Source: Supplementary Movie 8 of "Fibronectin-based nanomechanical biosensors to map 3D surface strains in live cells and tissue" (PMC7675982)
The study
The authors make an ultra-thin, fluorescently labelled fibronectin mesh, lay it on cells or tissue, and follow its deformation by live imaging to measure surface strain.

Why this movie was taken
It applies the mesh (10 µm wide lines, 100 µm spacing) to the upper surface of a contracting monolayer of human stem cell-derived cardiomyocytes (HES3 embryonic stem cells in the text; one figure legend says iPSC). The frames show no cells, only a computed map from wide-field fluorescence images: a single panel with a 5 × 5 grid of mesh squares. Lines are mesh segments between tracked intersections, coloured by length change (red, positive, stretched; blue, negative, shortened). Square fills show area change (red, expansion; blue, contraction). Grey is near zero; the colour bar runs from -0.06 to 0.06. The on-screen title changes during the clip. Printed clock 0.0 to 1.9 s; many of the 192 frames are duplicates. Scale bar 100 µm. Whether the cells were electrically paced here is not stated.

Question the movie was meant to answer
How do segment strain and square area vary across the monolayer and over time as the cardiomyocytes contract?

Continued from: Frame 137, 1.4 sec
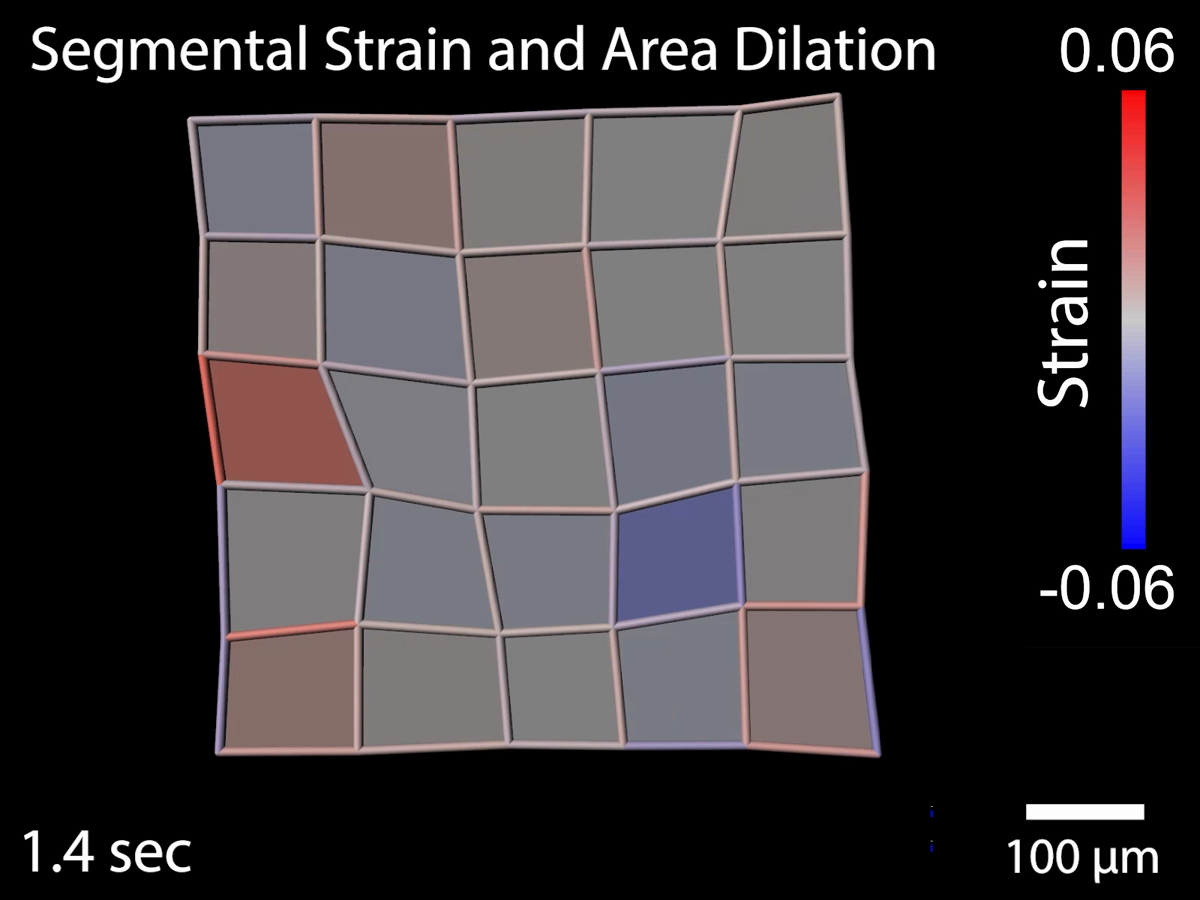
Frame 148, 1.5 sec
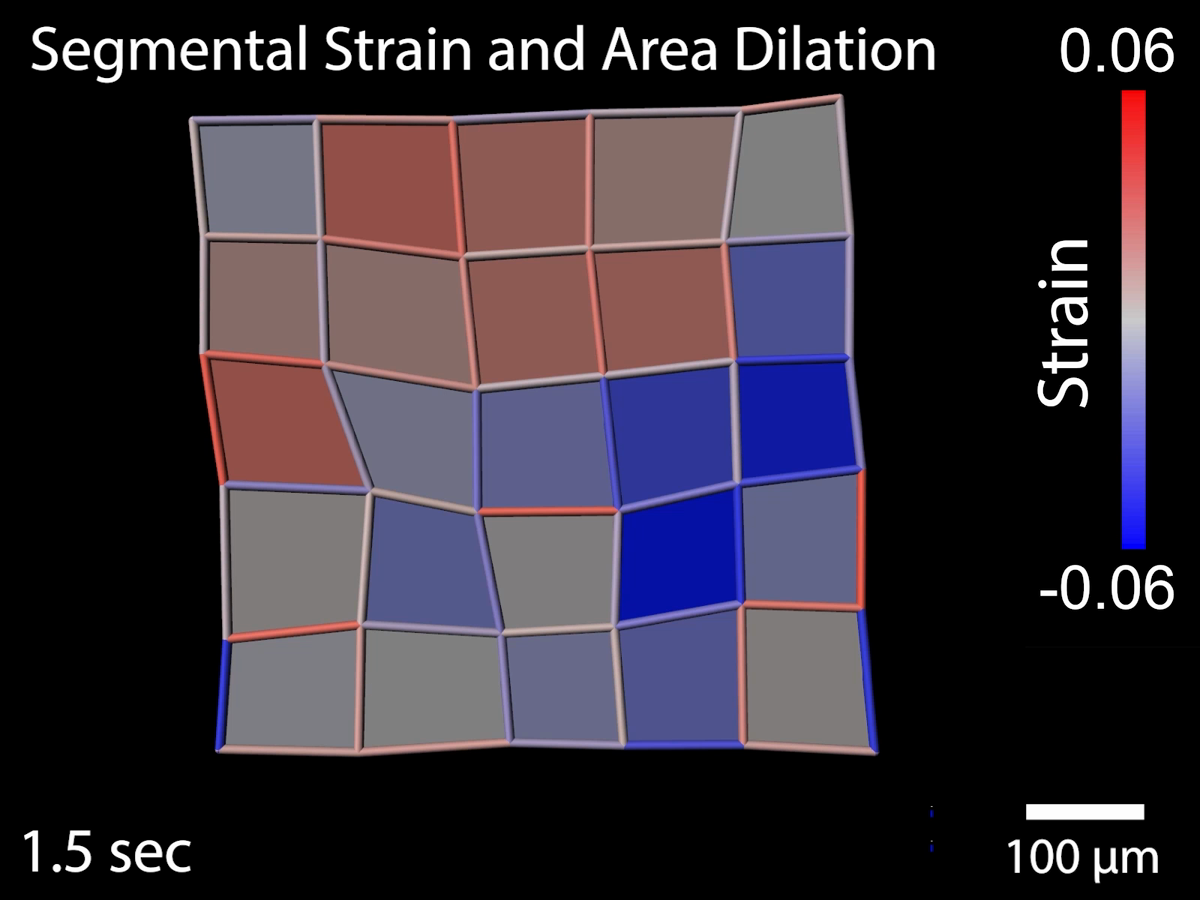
The sheet is now clearly in its third beat, confirming that the interior contractor's early shortening at 1.4 s was its start. That square goes from about -2% to nearly -6%, and the edge contractor from near zero to about -5%. Calcium-activated cross-bridges are probably cycling across the whole cluster, with the interior patch slightly ahead; its calcium rises about 0.04 s earlier in the calcium movie.

The mixed square again shortens along the two sides it shares with these contractors and stretches along the other two. The edge contractor shortens mainly along one axis. These directions, repeated over three beats about 0.7 s apart, point to built-in myofibril direction and stiffness.

The block toward the far corner expands to about +1 to +2.5%, while the corner stays near zero and the late square beside it near +1%. This tissue is probably being pulled before its own contraction develops, again consistent with its later activation.

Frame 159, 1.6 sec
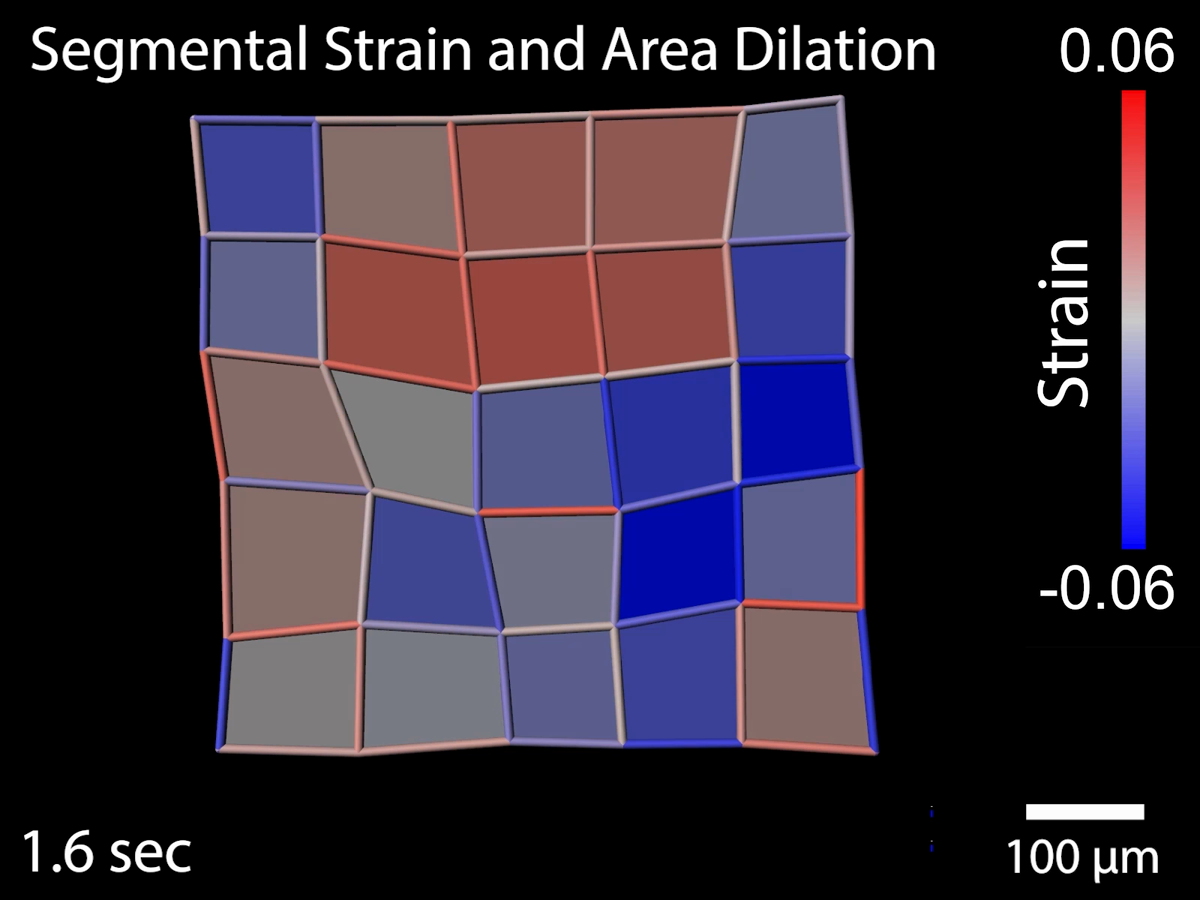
Late tissue near the far corner has now joined the third contraction, one step behind the main cluster. The corner drops from near zero to about -3% and the late square beside it from +1% to -1.5%, while the two strongest contractors reach about -6.5 and -7%, beyond the scale. In the late square, the outer side shortens, and the outer side of the next edge square begins to recoil, taking that square from about +2.5% to +1%. Cross-bridges are probably now building force here too.

The stretch moves inward: three adjoining interior squares rise to nearly +3%, probably because this weaker or more compliant tissue is pulled from both sides. The same shift came at 0.9 s, 0.7 s earlier. Its return makes tracking error a poor explanation for the corner's shrinkage and supports a built-in local delay. Because calcium rises about 0.11 s later near the corner, late activation is probably the main cause, though slower force development could add to it.

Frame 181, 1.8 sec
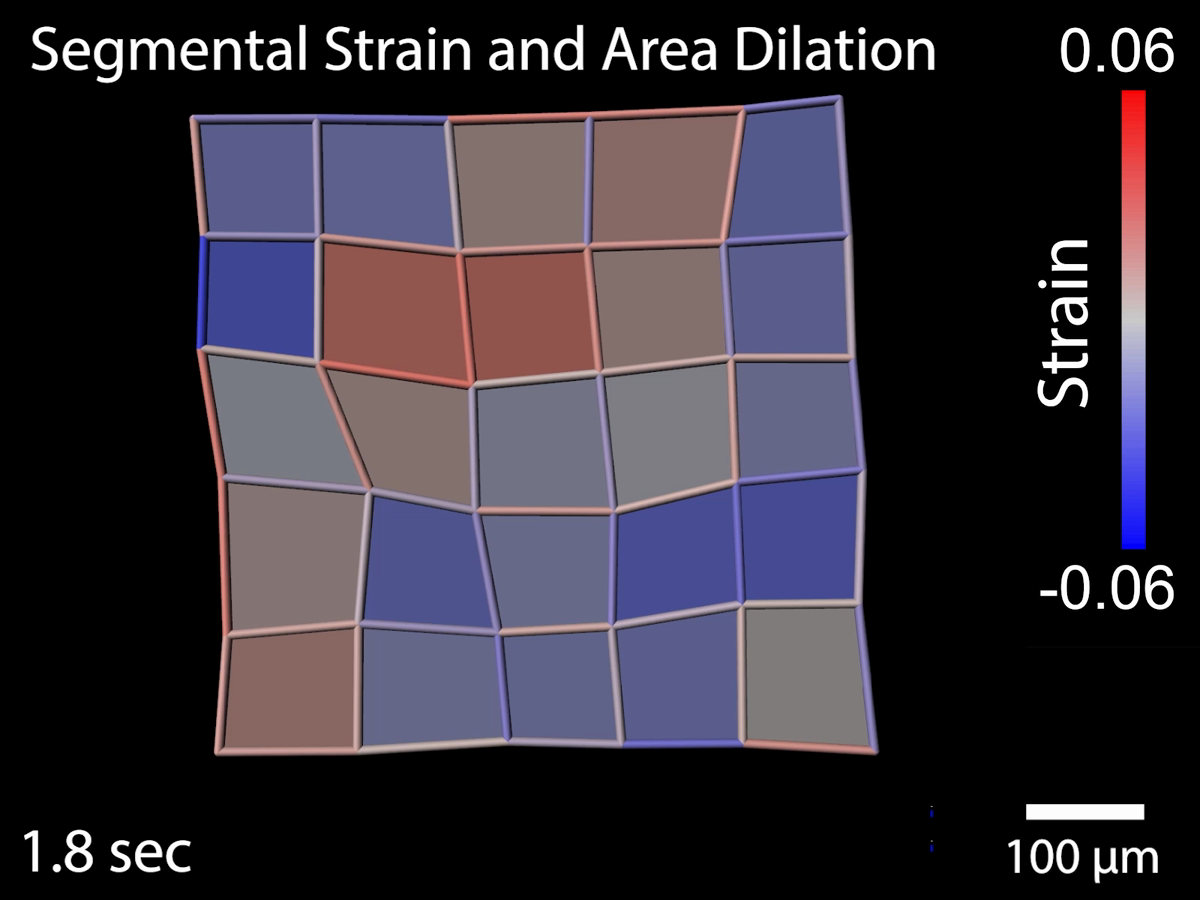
The sheet's main contractors are releasing their third beat while late tissue is still shortening. They held near peak through 1.7 s, then let go within one 0.1 s step: the edge contractor recovers to about -1%, its interior partner to about -2.5%, and the square touching both to near zero. Cross-bridges are probably detaching as calcium falls; cluster calcium is close to baseline in the calcium movie. The stretched interior pair recoils only to about +2%, probably because late tissue still pulls: the late square has shrunk steadily from about -1.5% to -3%, even as its corner relaxes, and its calcium is still above half of its transient. In the mixed square, the two stretched sides lose their load and recoil, so its area falls to about -2.5%, as at 0.5 s.

At 0.4, 1.1 and 1.8 s, release is progressively further along, and the second and third beats also showed earlier onsets at matching steps. This fits the 0.67 s period of the calcium movie rather than faster relaxation.

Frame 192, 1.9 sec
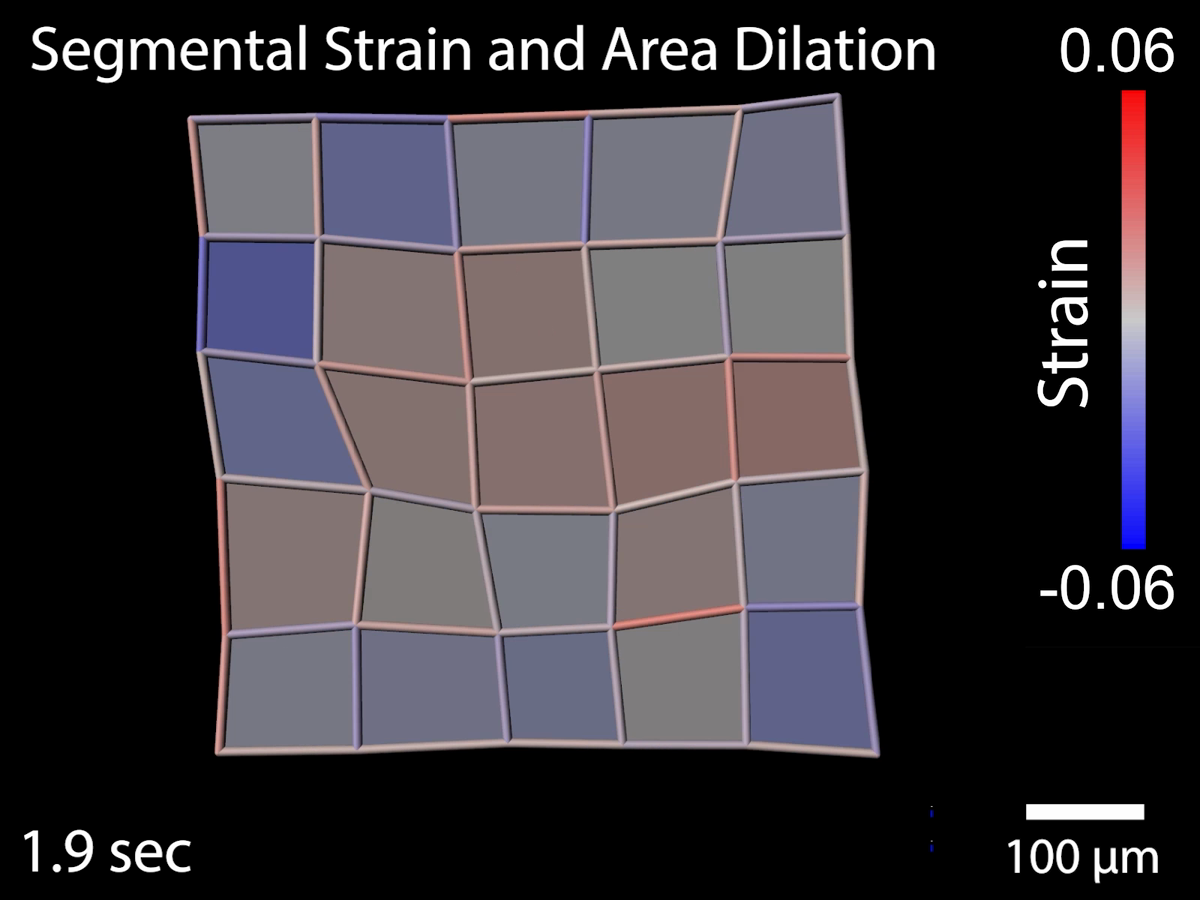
The main contracting cluster has now released completely while late tissue near the far corner still holds its third contraction. The edge contractor goes from about -1% to +1%, its interior partner from -2.5% to just under +1%, and the mixed square from about -2.5% to -0.5%. Cross-bridge detachment there has probably unloaded the stretched interior pair, which recoils from about +2% to under +1%. The late square eases only to about -2%, and the corner's neighbour stays near -2%, although the corner is back at zero.

The square touching both contractors is again slightly stretched, at about +1%, but this time its partner is no longer shrunken. That weakens my reading at 1.2 s that the partner pulls it out; still-contracting tissue elsewhere or a brief overshoot may contribute. A shift of 2–3 µm, real or mistracked, at one intersection could explain part of the partner's gain and the nearby corner's shrinkage.

The clock ends before the late tissue recovers, but three similar beats support a repeatable mosaic of strength and timing.

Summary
The cardiomyocytes form one joined sheet: calcium-driven sarcomere shortening in one patch stretches weaker, later or differently oriented neighbours, because junctions pass on the force. The fibronectin mesh reports this as surface strain. From near zero at 0.0 s, a first beat appeared by 0.1 s, with the main cluster reaching -6 to -7% area change at 0.2–0.4 s and an interior block stretching to about +3.5%. The cluster released abruptly at 0.5 s, and the sheet was almost flat by 0.7 s. A second beat was clear at 0.8 s, peaked at 0.9–1.0 s, released at 1.1–1.2 s and had nearly cleared by 1.3 s. A third began in one interior square at 1.4 s, peaked at 1.6–1.7 s and released at 1.8–1.9 s, with late tissue near the far corner still shrunken at the end. The paper's calcium movie of the same field (Supplementary Movie 4) gives a period of 0.67 s, about 89 beats per minute, and shows calcium rising in the main cluster before it shortens and falling before it releases. Cross-bridge attachment and detachment are inferred from other work.

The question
The movie answers this clearly for the pattern, partly for size and timing, and not by itself for cause. Contraction is a mosaic: squares range from about -7% to +3.5%, and some shorten along one axis while stretching along the other (0.2, 0.9, 1.0, 1.6 s). The mosaic recurs over three beats and nearly vanishes between them (0.7, 1.3 s). The whole mapped area shrinks by only about 0.8% at peak, so most local shortening is offset by stretch elsewhere. Timing also varies: the far corner shrinks after the main cluster (0.9, 1.6 s), and the late square beside it stays short as the cluster releases (0.5, 1.2, 1.9 s). The calcium movie points to two causes: activation reaches the far corner about 0.11 s late, and some deformed areas, notably the mixed square, show little calcium transient and are probably pulled passively. Colour saturates at ±6%, 0.1 s steps blur activation order, a few mesh strands are torn, and intersection errors of 1–2 µm rival small strains.

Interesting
1. Tissue near the far corner contracts late: pooled over about 14 beats, the corner reaches half its shrinkage about 0.08 s after the main cluster and the late square beside it about 0.18 s after. Calcium there rises 0.11–0.12 s late, an apparent speed near 0.4 cm/s against about 20 cm/s in a uniform monolayer (PMC5570338). I am confident that activation is late; why is uncertain, since slow coupling, cell-poor gaps or a roundabout path would all do it. Voltage mapping with pacing from opposite sides would test this: the lag should reverse if conduction sets it.

2. An edge square stretches before the second and third beats are established (+1% at 0.7 s, +2% at 1.4 s), while its own calcium is still at baseline and the main cluster's has risen. Early cells are probably pulling on tissue not yet active. My confidence is moderate, because shifts of 1–3 µm at an intersection could contribute. Blocking myosin in the early cluster alone should abolish this stretch.

3. The interior square touching both main contractors ends above its starting area after each release (about +1, +2 and +1% at 0.5, 1.2 and 1.9 s). Late tissue, whose calcium is still raised then, could be pulling it, or it may overshoot. The recurrence is moderately secure, the mechanism uncertain. Locally blocking myosin in the late patch should abolish the stretch if pulling causes it.

